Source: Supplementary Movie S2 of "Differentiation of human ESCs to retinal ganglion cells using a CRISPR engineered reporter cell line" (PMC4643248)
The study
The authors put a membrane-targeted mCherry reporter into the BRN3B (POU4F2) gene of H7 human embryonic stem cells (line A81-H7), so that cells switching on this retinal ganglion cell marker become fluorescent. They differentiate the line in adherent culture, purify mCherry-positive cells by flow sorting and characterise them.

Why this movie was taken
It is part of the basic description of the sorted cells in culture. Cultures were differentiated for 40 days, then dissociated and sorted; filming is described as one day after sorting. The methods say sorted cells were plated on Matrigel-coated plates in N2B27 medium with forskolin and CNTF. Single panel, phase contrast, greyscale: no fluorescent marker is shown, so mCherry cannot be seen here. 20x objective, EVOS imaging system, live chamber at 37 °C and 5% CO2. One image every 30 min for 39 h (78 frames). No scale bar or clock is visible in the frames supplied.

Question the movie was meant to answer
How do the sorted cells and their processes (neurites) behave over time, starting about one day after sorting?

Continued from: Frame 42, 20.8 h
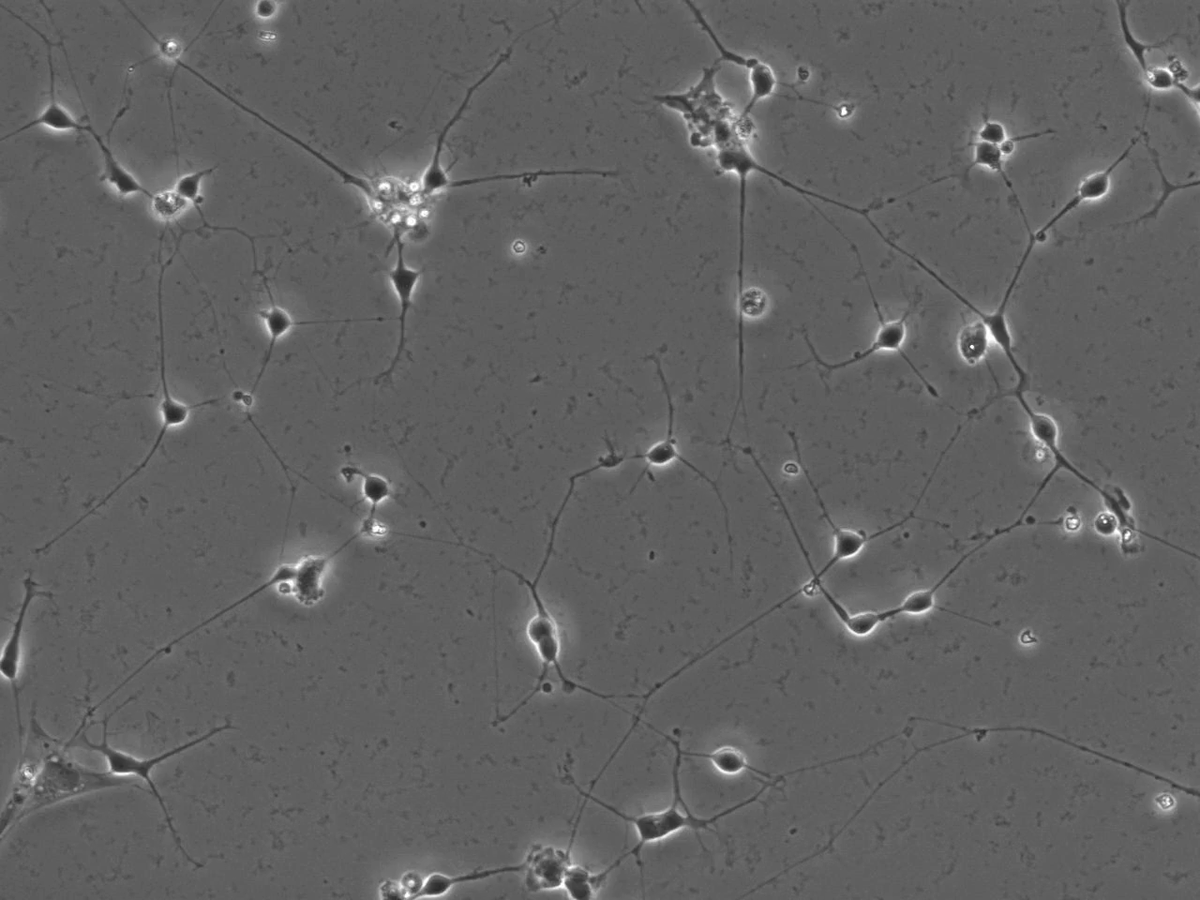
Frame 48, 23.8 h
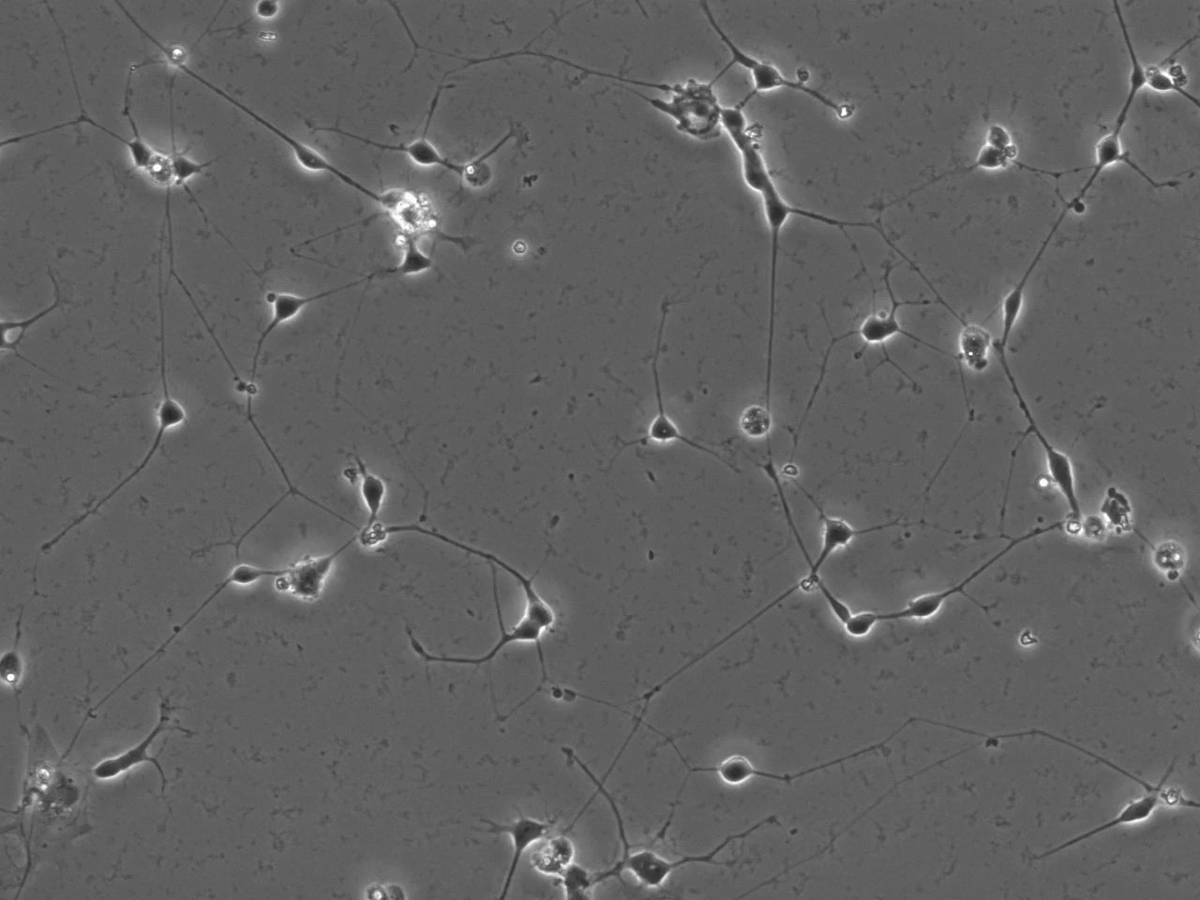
The neurons are using both debris-bearing clusters as way stations, migrating out along existing neurites. From the left cluster, one soma emerges onto the long upper-left cable and is well clear by 22.3 h. The upper neuron loses its sideways process by 21.8 h and climbs its remaining one, and by 23.3 h a round, granular cell has followed it out, probably towed by adhesion. The spindle neuron detaches by 21.3 h, swings away, then returns by 22.8–23.3 h, so leaving is reversible. At the upper cluster, somata file down the taut neurite from 22.3 h, probably using it as a track, while the granular cell ahead slides about four diameters down the same neurite.

The central spindle neuron and forked neuron part by 21.3 h. The forked cell withdraws that branch and strengthens its link to the left-hand node into a thick arc, consistent with growth shifting to the surviving contact. A long process from the upper cluster also meets the left cluster's climbing neuron at 22.8 h. The round bipolar neuron keeps its long rightward neurite.

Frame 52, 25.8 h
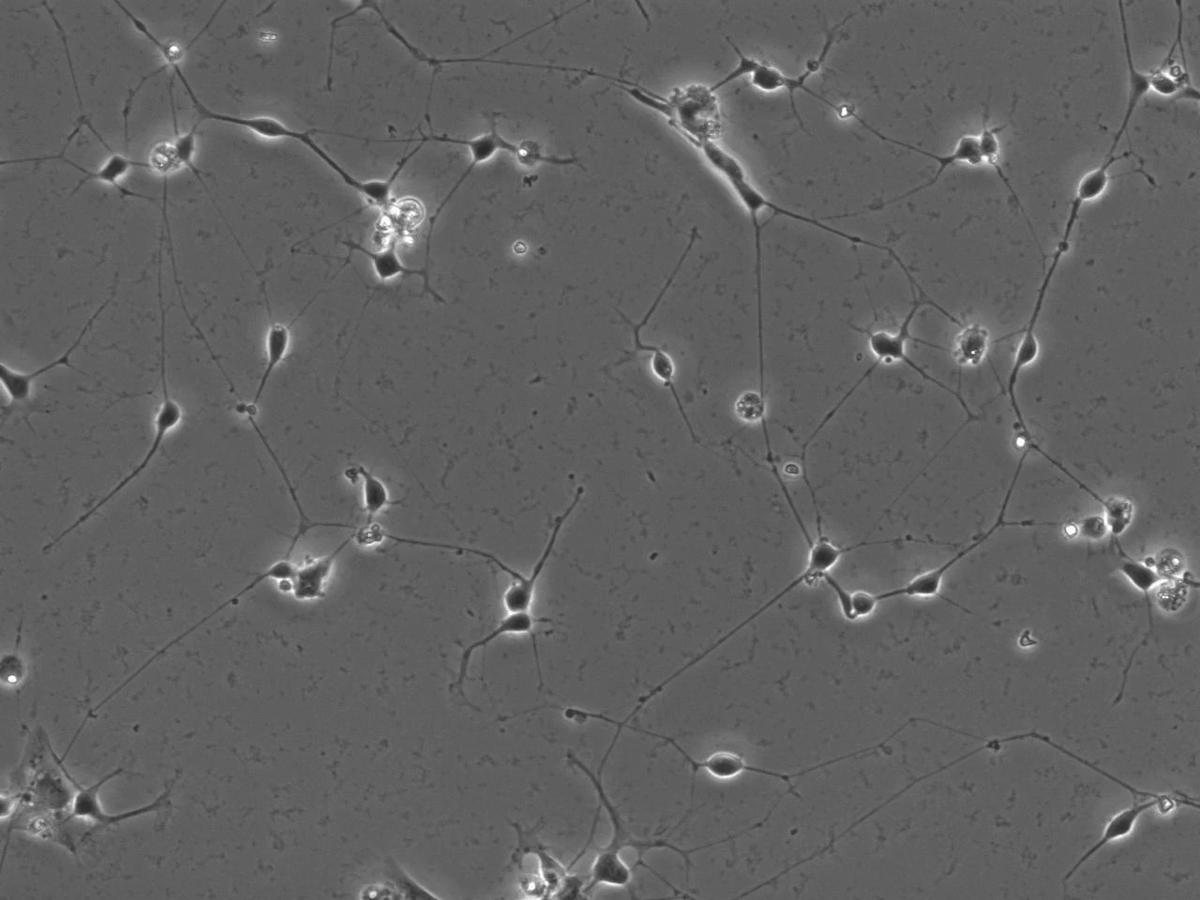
The neurons keep using debris-bearing nodes as stepping stones, and the neurites they leave behind re-tension around them. The lowest soma of the right-hand chain enters the adjacent debris by 24.3 h, squeezes past it by 24.8 h, and by 25.3 h reaches the rounded granular cells beyond, where it extends a fresh process. Its departure briefly slackens the lower link, which straightens into a Y-junction by 25.3 h, suggesting that surviving contacts took up the load. Beside this chain, the multipolar neuron replaces several short branches with fewer long, straight ones, consistent with selective stabilisation.

Other moves are partial or reversible. The forked neuron and its partner remain together while a thick new process rises from the upper soma by 24.8 h. The upper neuron of the left-hand pair slides about one soma length toward the lower node and lengthens along that line, while its link to the neuron beneath the debris cluster thins from 25.3 h to a fine strand without being lost. The somata filing from the upper cluster have stalled at the branch point, with the granular cell ahead also nearly still. At lower left, a motile neuron joins the flat cell.

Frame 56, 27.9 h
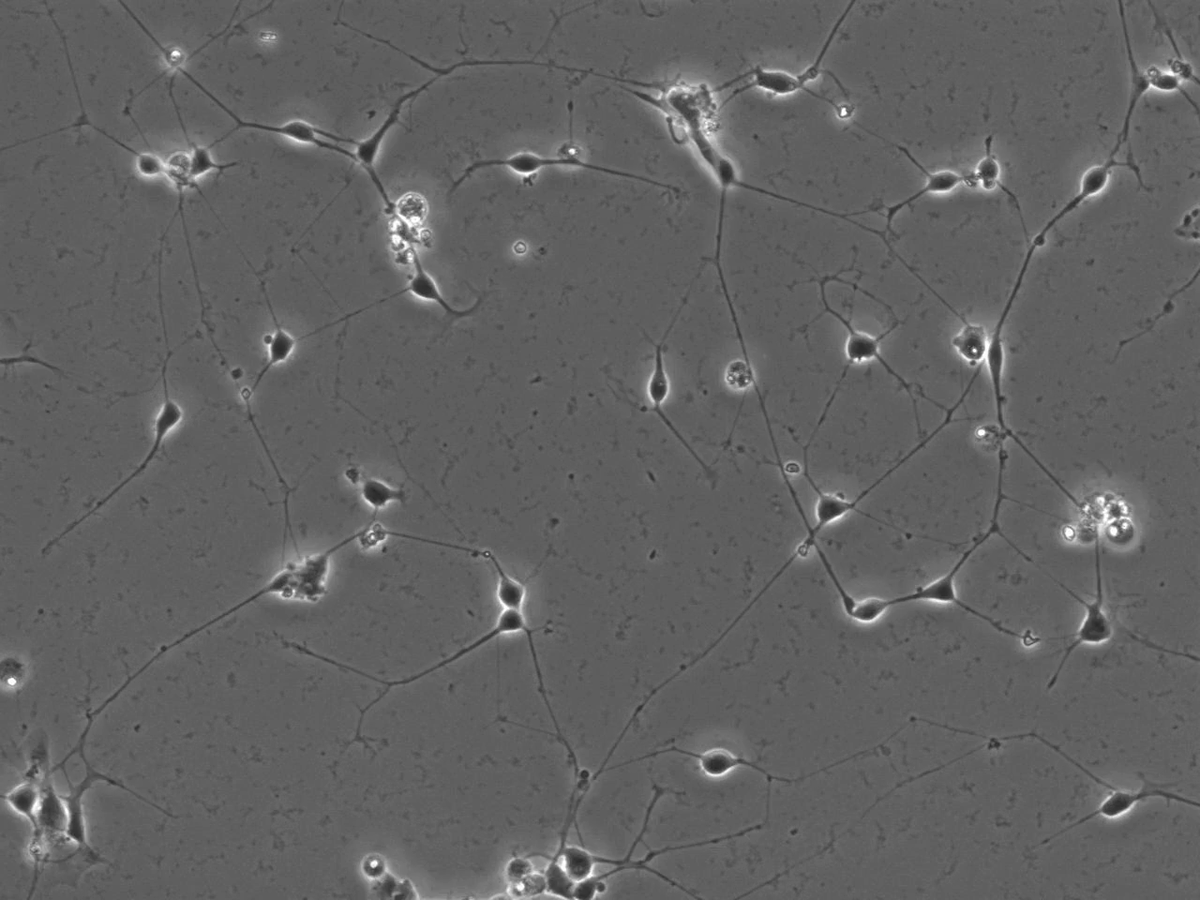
The neurons are now sorting debris from living links: a moving soma tows dead or dying cells to a node, then leaves them. The neuron that had reached the granular cells beyond the right-hand chain moves back with them by 26.3 h, leaves them in the adjacent debris by 26.8 h, and continues away trailing a taut process. Adhesion probably makes the cargo passive, so this need not be active clearance.

Faint contacts can become load-bearing. A thin neurite from the neuron at the foot of the long taut neurite toward the chain is a firm, straight cable by 26.8 h, and by 27.4 h its soma has slid off the node onto it, consistent with traction along the new anchor. The central spindle neuron's upper process likewise meets the taut neurite by 27.4 h and bends it toward the cell; the kink is still there, farther down, at 27.9 h, direct evidence of a sideways pull.

The forked pair's upper process proved transient, collapsing from a thick process to a thin thread by 26.3 h. The lower soma instead lengthens a branched process, and its fine link to the node below, already present at 25.8 h, becomes a straight cable by 27.4 h.

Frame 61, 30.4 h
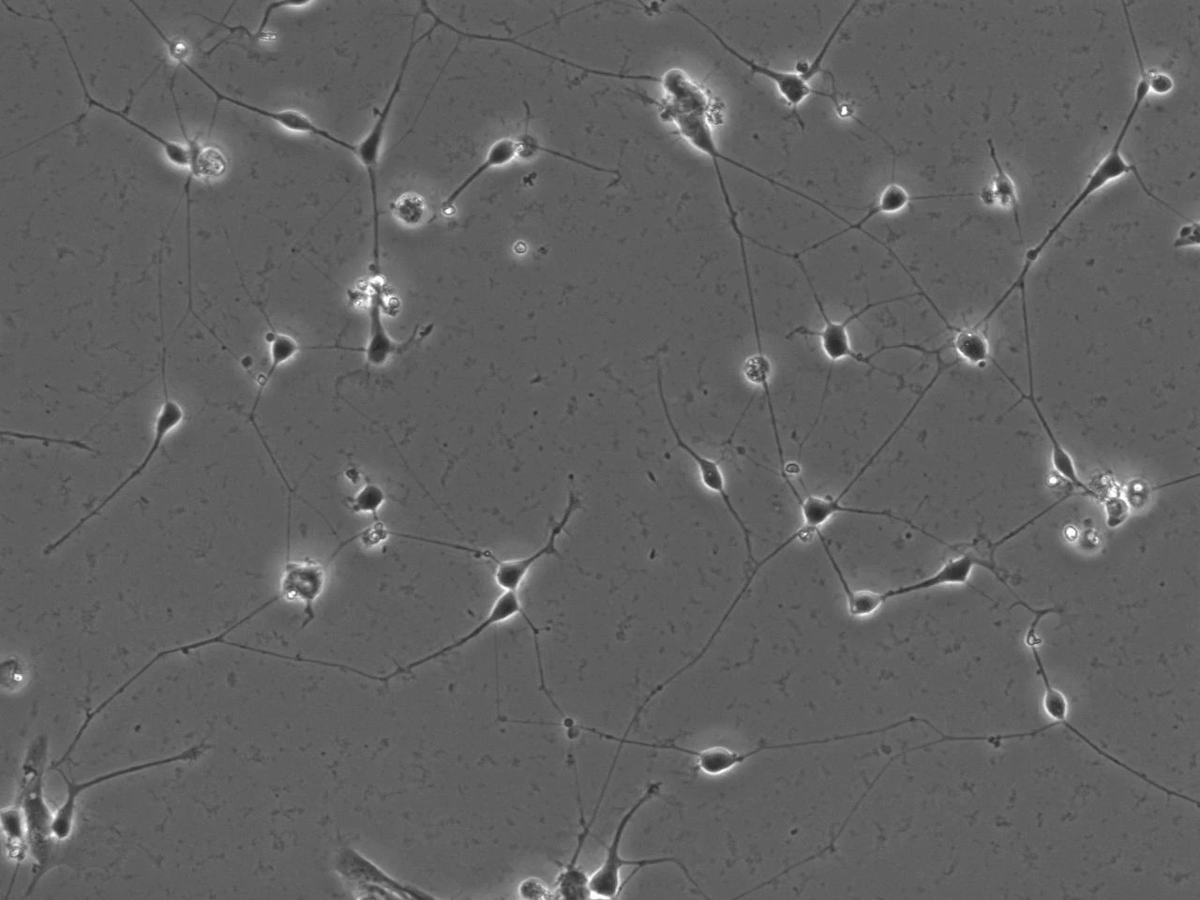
The neurons are migrating behind processes that extend first, and free neurites are becoming anchored links. The central spindle neuron shows this order: its lower process lengthens by 28.4 h, its soma follows by about two soma lengths by 28.9 h, then movement slows. By 29.9 h that process is joined to the long diagonal cable running from the foot of the taut neurite, and the cable is bent toward the cell at the junction, while a trailing process persists. This fits leading-process traction followed by nucleokinesis. At lower right, a neuron likewise reaches the debris fragment above it by 29.9 h, and its soma climbs toward it in the last half hour.

The forked pair's lower soma joins its branched process to the left-hand cable by 29.4 h; that junction survives, while the upper soma sends out a new thick process ending in a splayed tip, probably a growth cone.

The neuron below the left debris cluster swings downward with most of the fragments, but a large granular cell stays put and ends detached, so towing depends on adhesion. On the right, one chain soma slides down toward the debris, and the neuron below it leaves view after 28.9 h.

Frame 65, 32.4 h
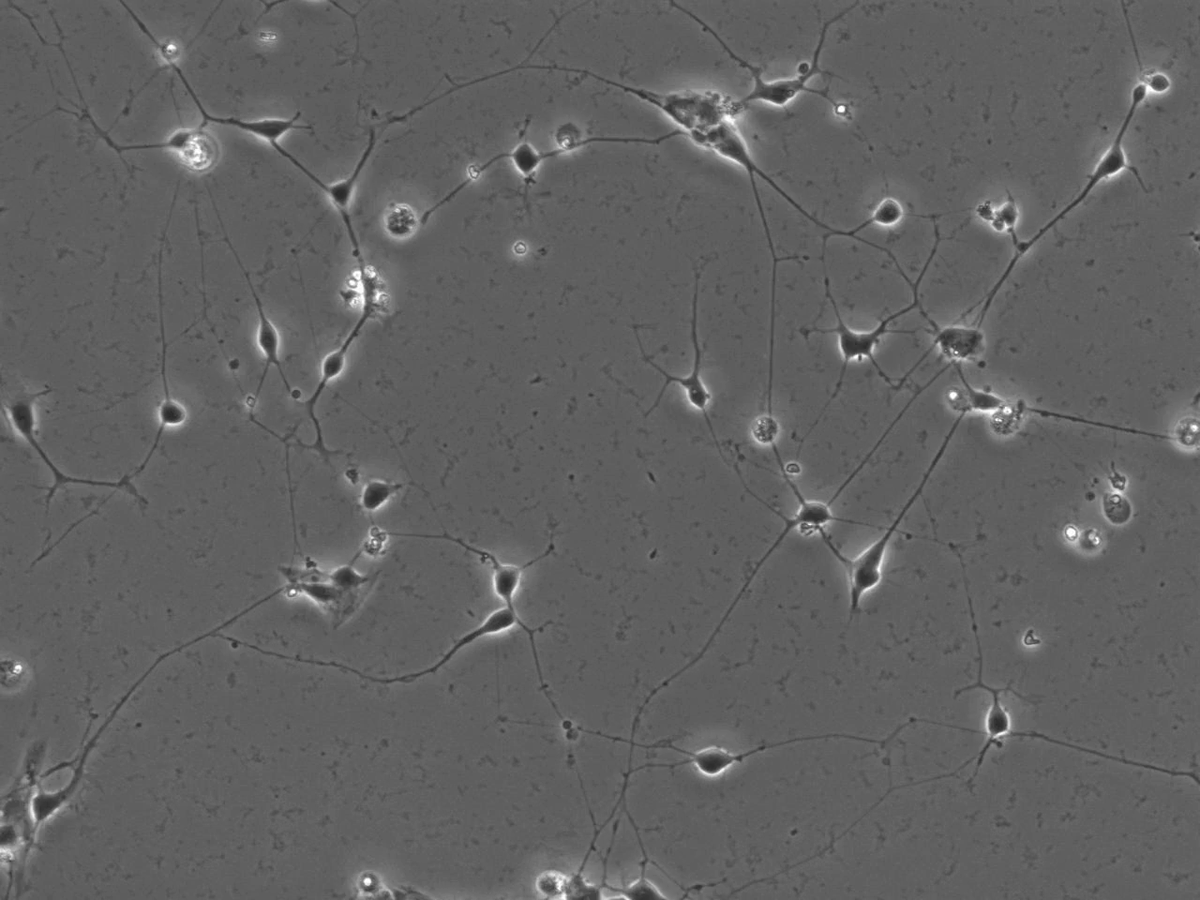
The right-hand network rapidly redistributes its load, as neurons draw together and one contact system gives way. The two lower-chain somata approach steadily and overlap by 31.9 h, resembling one large spindle. In the last half hour, the neuron beside the debris jumps upward with attached fragments to just below the now-flattened, granular node cell. Its old vertical link disappears while its neurite to the paired cells swings upward but holds. Breakage or detachment releasing stored tension is likelier than crawling. An oval granular cell stays behind.

At lower right, the climb noted earlier reverses after 30.9 h. The neuron drops its debris fragment by 31.4 h, slides back with a stretched process, and by 32.4 h sprouts short new branches at its top.

At the left edge, a migrating neuron enters view behind its leading process. The splayed tip touches the lower process of the long-stationary left-hand neuron at 30.9 h, draws back, then crosses it by 31.9 h and reaches beyond, so first contact neither stops nor holds it. The rounded left-hand node spreads into flattened cell bodies, so at least part of it is probably alive.

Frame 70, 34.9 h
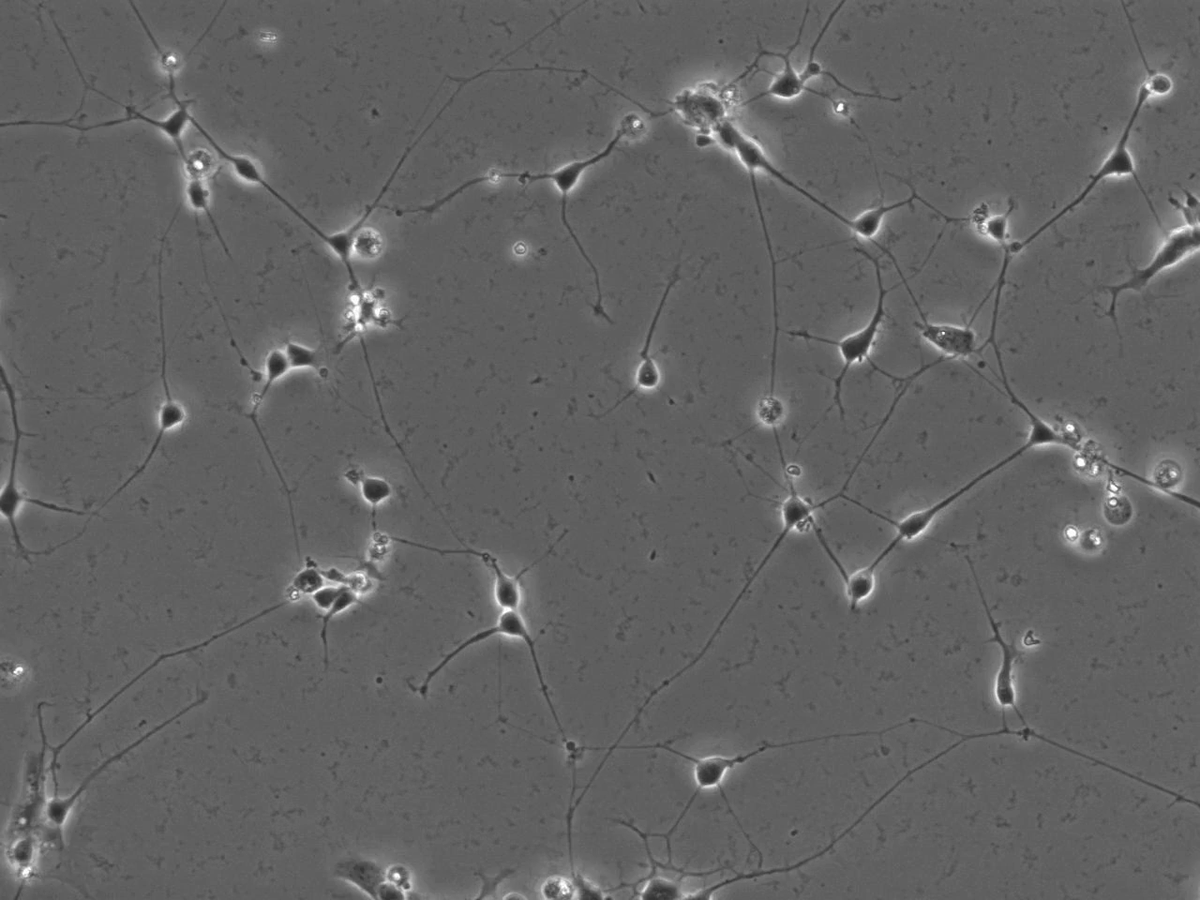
The neurons keep changing anchors, and several links that had looked stable fail. Beneath the left debris cluster, one soma swings sideways to the spindle neuron by 32.9 h, while its trailing process still holds the debris. That tether is gone by 34.9 h, leaving the two somata side by side. A thick process grows down from the debris by 34.4 h and meets a faint strand already leading to the forked pair's neurite; by 34.9 h the two form one straight cable, so growth along an older neurite probably relinked the node.

The forked pair's junction with the left-hand cable did not last: its arc lets go by 33.4 h and shortens to a splayed tip, probably after adhesion failed. The central spindle neuron likewise withdraws its lower process and ends isolated.

On the right, the recent jump reverses. The debris-side neuron slides back down with fragments, and the overlapped pair separates by 33.9 h but stays linked, consistent with shifting tension.

A round granular cell moves to the upper-left chain by 33.4 h, probably towed, and remains there after the neurite that reached it retracts. That neuron then extends a new downward process.

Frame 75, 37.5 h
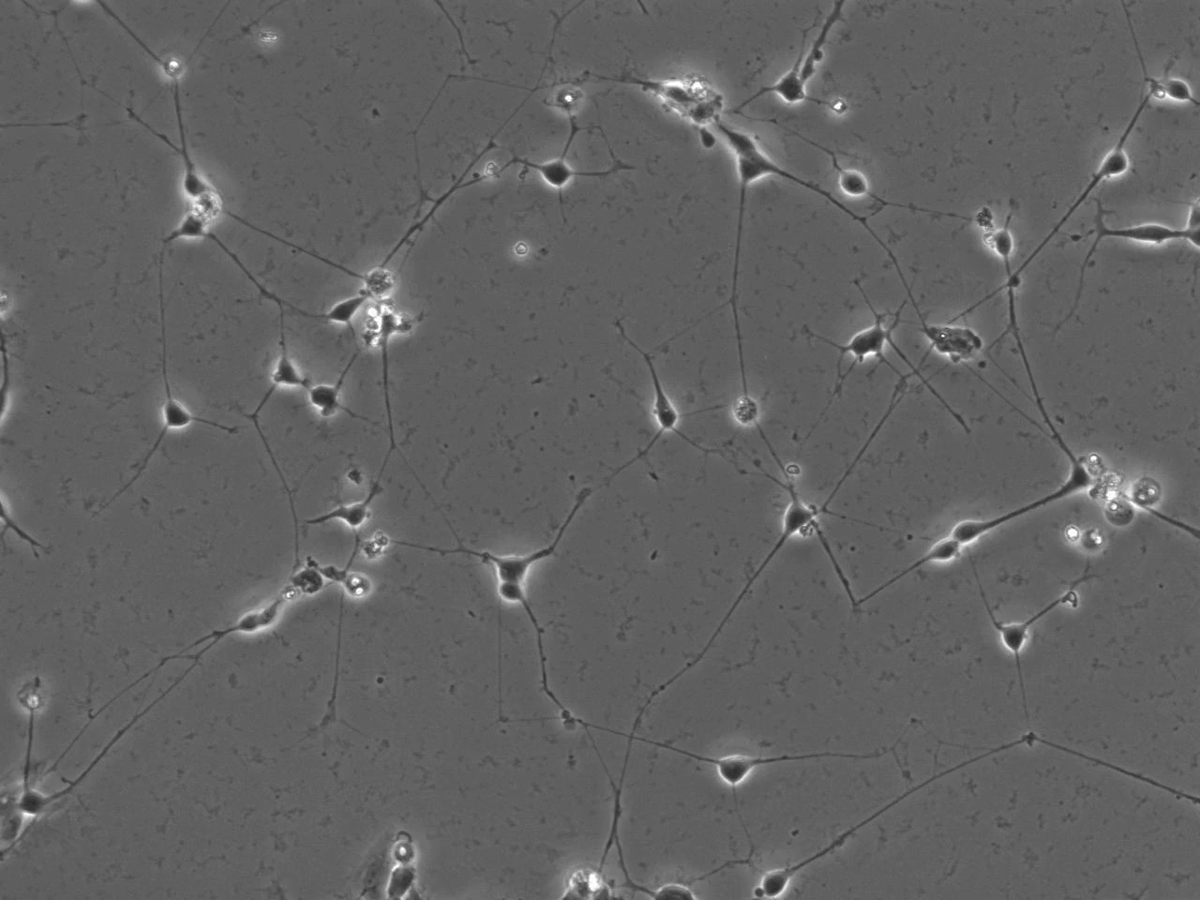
The neurons are still rebuilding links, and cells that looked disconnected rejoin the network. In the forked pair, both somata extend and withdraw processes repeatedly. The lower soma's freed arc lengthens by 35.5 h, is a stub at 36.0 h, regrows by 37.0 h and is gone by 37.5 h. The upper soma's process is long at 36.0 h, short again at 36.5 h, then becomes long and thick within the last half hour and meets the central spindle neuron. That cell is also linked to the taut neurite by 36.5 h, so its isolation was temporary.

Somata and neurites move semi-independently. By 36.5 h one soma has left the cable running down from the upper debris cluster, yet the cable persists, implying that it contains other cells' neurites. The lower-chain somata merge by 36.5 h and separate by 37.5 h, farther up their line. The sharp bend they left behind remains, probably pinned by substrate adhesion.

At left, the neuron beside the debris cluster gives up its position by 35.5 h; a thick new link toward the upper neuron appears at 37.5 h. One soma leaves the lower node along its long cable, now paired with a neighbour's process, consistent with neurite-guided migration.

